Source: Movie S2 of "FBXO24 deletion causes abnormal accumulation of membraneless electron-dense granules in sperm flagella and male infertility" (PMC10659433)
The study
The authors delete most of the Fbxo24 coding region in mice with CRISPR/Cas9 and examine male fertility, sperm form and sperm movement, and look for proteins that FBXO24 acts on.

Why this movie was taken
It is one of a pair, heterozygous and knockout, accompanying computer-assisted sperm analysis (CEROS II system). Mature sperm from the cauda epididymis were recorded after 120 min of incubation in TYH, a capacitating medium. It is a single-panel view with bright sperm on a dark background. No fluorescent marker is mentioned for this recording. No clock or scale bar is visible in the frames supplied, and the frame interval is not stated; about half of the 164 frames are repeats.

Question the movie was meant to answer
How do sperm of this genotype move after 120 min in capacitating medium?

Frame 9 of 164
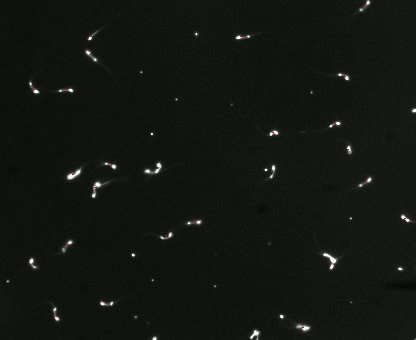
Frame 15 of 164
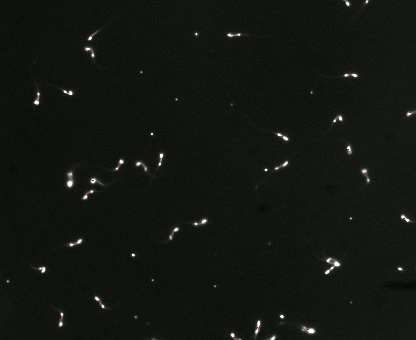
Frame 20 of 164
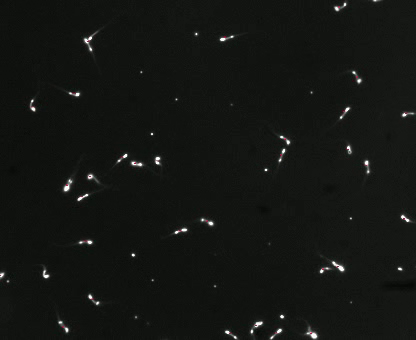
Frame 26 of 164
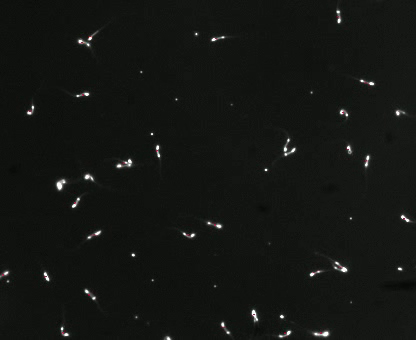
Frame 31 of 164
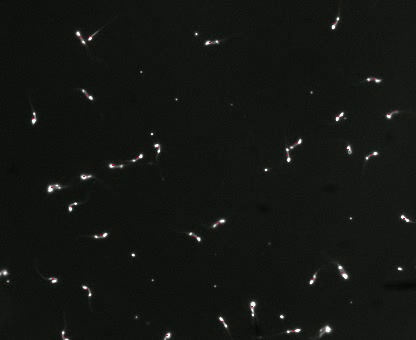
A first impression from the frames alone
An active sperm that goes nowhere: flexing through rings and rods while staying in place. Seen: this cell goes from rod to hook to near-ring and back (ring-like around 25-28, short rod by 31-33), but in every sampled frame of the full pass it stays within about one head-plus-midpiece length. Its neighbours move about two to four lengths. My notes listed only three stationary cells, all motionless, and missed this fourth, which is alive but non-progressive. Inference: strong bending without travel could be the turning, high-amplitude form of hyperactivation, a cell lightly tethered to the glass, or a midpiece defect that turns thrust into rotation. Established: capacitated mouse sperm can switch to vigorous, poorly progressive beating. Pooled CASA averages would hide such a cell.

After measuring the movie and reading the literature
One sperm swims, folds, then beats in place
In what is almost certainly the normal control recording, one of about 30 moving sperm first swims forward at ordinary speed, then folds its front end into a ring, and then keeps beating with almost no travel; why it stops cannot be told from this clip.

First, what could not be shown: the cause. The tail is too faint to follow, there is no depth information, scale or frame rate, and no uncapacitated recording. Everything below about this behaviour concerns one cell, one event, one movie.

The cell is real and single, but 'goes nowhere' describes only the later part of what it does. The file replays 45 unique frames about 3.7 times; frames 9 to 51 contain 42 of them. Replays add no evidence of persistence.

Over the first twelve unique frames the sperm swims up and to the right at 1.39 px per frame, the 68th percentile of same-length stretches from 31 other moving tracks. Its head and midpiece then fold into a hook and a ring. From about file frame 31 to 49 it beats while its centre hardly travels (0.10 px per frame), its apparent length swinging between about 10 and 20 px; it folds again in the last two frames. Its smallest 20-frame displacement is about 0.7 px; among 30 other tracks the smallest is 5.2 px. The outlier is therefore genuine: 1 stalled track, 0 of 30 others.

The genotype matters. The brief favoured knockout, but 24 of 28 to 30 of 34 objects move here and 2 of about 55 in the other movie; the paper plots about 82% and 5% motile for heterozygote and knockout. This is almost certainly the control, so a knockout midpiece defect is a poor explanation.

Three ordinary explanations remain, and a measurement counts against each. Permanent tethering is excluded because the cell swam first. A new attachment is possible, but neither the body nor the dim tail dot shows a pinned point (about 2 px wander; motionless cells below 0.1). Out-of-plane swimming is possible, but the cell brightens by 12% in the stall. Free, strongly bending turning is possible, but no other track loses its travel so completely. I put the ordinary family at 70% and cannot choose within it.

The kind of behaviour is published. Babcock and colleagues filmed mouse sperm changing between swimming and reversible attachment, including a swim ended by attachment and a tethered sperm that did not spin. Strong switching bends are known in capacitated wild-type sperm. What is left as new is one ring fold before one stall. That the fold causes the stall is untested, and an earlier hook in the same cell did not stop it. The source paper, in the text and figures checked, plots averages only.

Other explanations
1. Two sperm exchanging places: rejected (<2%); continuous in 45 of 45 unique frames.
2. Replay makes it look long-lasting: true for persistence; the stall itself lies within one pass.
3. Fbxo24-knockout midpiece defect: about 2%; rests on the genotype inference.
4. Chance structural defect in one control cell: about 5%; it swam at the 68th percentile before folding.
5. Tethered throughout: rejected; it advances 15 px in u0-u11. An attachment starting about u20 is allowed.
6. Snagging on faint material or another cell: about 12%; no bright neighbour touches it, faint material would be missed.
7. Free circling: about 3%; axis hardly turns in the stall.
8. Drift, focus or compression: rejected; motionless cells wander <0.1 px per axis.
Remaining about 6%: something not considered.

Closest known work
Nearest: PMC4354980 (Babcock 2014, opened; checks, parts of the early Results not read). Same: mouse epididymal sperm in one field switch spontaneously between free swimming and reversible attachment, including 'transient linear swim terminated by attachment', abrupt trajectory changes, and a tethered sperm that does not spin; mean beat 8.7 Hz in bicarbonate medium. Differs: high-speed imaging with visible tails, attachment demonstrated; here attachment is not shown and no pivot was found. No ring fold just before a stop in the passages read. Left as new: only that one cell folded into a ring before stalling.
PMC3854790 (CRIS, passages): capacitated wild-type mouse sperm have strongly asymmetric beats, switching between pro- and anti-hook bends in one cell; no swim-fold-stall sequence in the passages.
PMC8773617 (passages): hyperactivated mouse sperm have high-amplitude bends, figure-of-eight or whip-like motion, lower linearity; averages.
PMC10879342 (passages): CASA VCL and ALH rise on capacitation; no stalled cells described.

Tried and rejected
Persistence across replays: not independent.
Pinned point: none in the body, none in the tail dot; this went against tethering.
Defocus in the stall: brightness rose, not fell; against out of plane.
Second stalled cell: 0 of 30 other tracks; the 5.2 px case is a zig-zag swimmer and the 8.3 px case keeps advancing, the 6.5 px track adjoins a motionless cell.
KO counterpart: two movers, neither stalled.
Withdrawn from my first draft: agreement of VSL with the paper was said to support 60 Hz. It does not: scale was fitted to VCL, and the VSL/VCL ratio is independent of frame rate. No speed in um/s or formal hyperactivation class is claimed. Also corrected: frames 9-51 lack three of the 45 unique frames.
Literature: 7 searches.

